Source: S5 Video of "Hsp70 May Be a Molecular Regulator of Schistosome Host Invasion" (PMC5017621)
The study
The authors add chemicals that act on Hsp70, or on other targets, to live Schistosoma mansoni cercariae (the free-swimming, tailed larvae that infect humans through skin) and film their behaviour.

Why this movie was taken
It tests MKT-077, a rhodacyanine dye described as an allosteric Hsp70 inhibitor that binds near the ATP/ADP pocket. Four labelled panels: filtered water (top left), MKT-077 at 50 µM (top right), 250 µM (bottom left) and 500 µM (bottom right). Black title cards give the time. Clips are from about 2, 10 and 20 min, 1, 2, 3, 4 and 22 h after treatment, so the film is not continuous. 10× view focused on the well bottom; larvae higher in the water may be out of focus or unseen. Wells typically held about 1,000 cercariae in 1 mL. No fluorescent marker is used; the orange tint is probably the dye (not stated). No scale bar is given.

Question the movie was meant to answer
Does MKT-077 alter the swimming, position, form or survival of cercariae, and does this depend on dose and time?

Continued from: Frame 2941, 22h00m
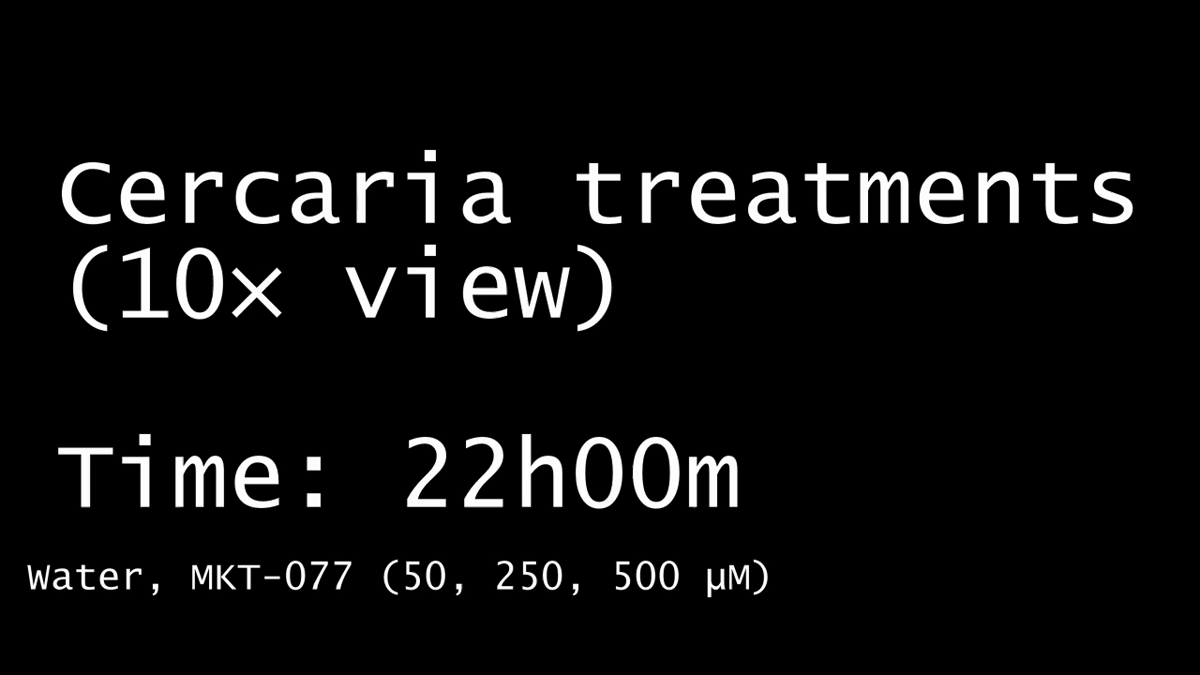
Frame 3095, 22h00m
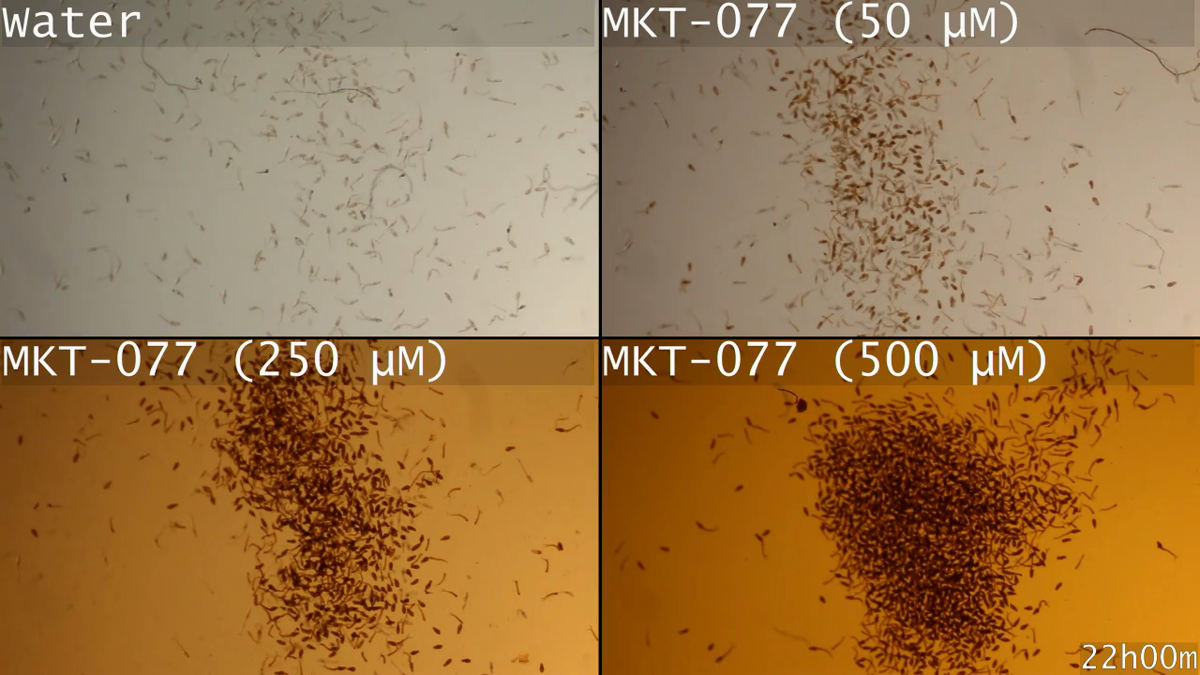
By 22 h MKT-077 has broken up many larvae at all three doses. Plump, oval, strongly tinted heads lie without tails, and detached tails, some still showing the fork, lie among them; other larvae are tinted but still joined. Loss of tails without skin or lipid contact is here probably part of dying rather than the normal step of invasion. These bodies form dense masses that grow larger and tighter from 50 to 500 µM. Swirling can sweep inert bodies together, so the tinting and detachment are firmer signs of damage than the heaps.

The 50 µM well holds two kinds of larvae: tinted, swollen ones, many tailless, and pale, slim ones with tails. The same tinted kind was a small minority there at 4 h. Pale tailed larvae also lie beside the 250 µM mass, while at 500 µM almost every clearly resolved body is dark. This suggests that each larva fails separately, as its tegument stops excluding dye or its mitochondria load with it, and that more have failed at higher dose.

Water larvae have also settled in greater numbers than at 4 h, mostly flat in a loose group, but stay pale and mostly tailed, so ageing alone does not produce the treated form. Glycogen exhaustion, mitochondrial poisoning or lost Hsp70 function could all contribute.

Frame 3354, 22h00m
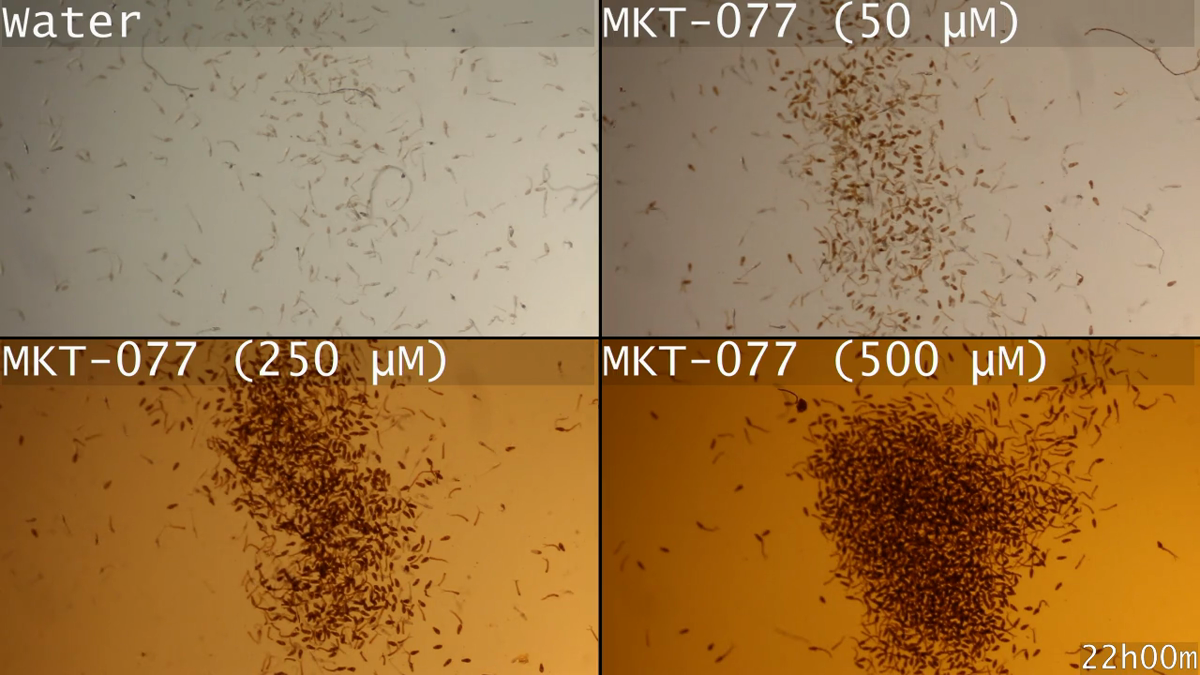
At 22 h movement separates the living from the failed within each treated well. At 50 µM the strongly tinted bodies, joined or tailless, keep their places throughout, while a share of the pale, tailed larvae around them leave, arrive or turn. At 250 µM the same holds: dark bodies and loose tails beside the mass do not move, but pale tailed larvae on both sides swim or change posture, and the mass itself slowly deforms, perhaps by water flow or by such larvae pushing. At 500 µM I can find no larva that moves. Survival thus appears to fall with dose, reaching few or none at the top.

Most flat water larvae are just as still, as glycogen exhaustion would predict, but a few compact ones appear, leave or move among them, so the control population is not wholly spent. Stillness alone therefore says little at this age; stillness together with dye filling and tail loss is better evidence of death.

Lost ATP, collapse of protein upkeep without Hsp70, or both could have stopped the muscle. Whether dye entry kills the larva or dead larvae simply let dye in cannot be told here, and small twitches inside the masses would be hidden.

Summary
*Schistosoma mansoni* cercariae live on stored glycogen and use a muscular tail to alternate swimming up with sinking. From 2 to 20 min larvae moved in all wells, but treated ones stayed in place more often than those in water and formed heaps at every dose by 20 min, without dose order. At 1 h the heaps had loosened at 250 and 500 µM, and at 2 and 3 h the 50 µM larvae moved as much as controls. From 2 h mostly straight, full-length larvae carpeted the 500 µM bottom; about three quarters kept their place through the 2 h clip, against about a third in water, and 250 µM lay between. From 3 to 4 h a few swollen, strongly tinted, still bodies, some tailless, appeared at every dose. By 22 h such bodies and detached tails filled dense masses, larger with dose. Pale, tailed larvae still moved at 50 and 250 µM, but none was seen moving at 500 µM. Water larvae were pale, mostly tailed and mostly still, though some moved. Loss of tail-muscle ATP, nerve drive or Hsp70-dependent protein upkeep could explain this, and the movie cannot choose among them.

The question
Largely yes. MKT-077 alters swimming and position with dose and time: 500 µM separates at 2 h, and at 4 h larvae at every dose stay put more often than in water. It alters form: swollen, dye-filled bodies and shed tails begin as a minority at 3 to 4 h and are common at all doses by 22 h, but not in water. Survival very probably falls with dose, because the dye-filled bodies never move while pale neighbours do, and moving larvae are lost at 500 µM; no viability stain confirms death. The early heaps are weak evidence, since a solvent-only well in another film of the study held as many larvae still at 20 min. In a further film 500 µM formed no such carpet at 2 to 4 h and no tight heap at 24 h, yet its larvae were again dark, often tailless and motionless, so heaping is not the core effect. Unequal larval numbers, moved fields and the unfilmed 18 h limit the comparison, and nothing here shows that Hsp70 is the target.

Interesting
1. At 50 µM, tinted and untinted larvae share one well: tinted ones are a still minority at 4 h and many by 22 h, while untinted neighbours keep swimming. Each larva probably fails abruptly when its tegument or mitochondria give way (moderate confidence); dye entering already dead larvae is the alternative. Following single larvae with dye fluorescence and a viability stain would show which comes first.

2. Tails are shed at all doses by 22 h without skin or lipid. This could be breakdown at the body–tail junction in dying larvae, or a partial switch toward the invasive form (the first is more likely, since detached heads do not crawl). Staining for gland emptying and testing whether heads survive in culture medium would separate them.

3. The 50 µM larvae stayed put more than controls at 20 min, matched them at 2 and 3 h, then stayed put more again at 4 h. Brief irritation followed by slow toxicity could do this, but well-to-well variation is large and the field moved between clips (low confidence). Continuous filming of unmoved replicate wells with matched numbers would tell.

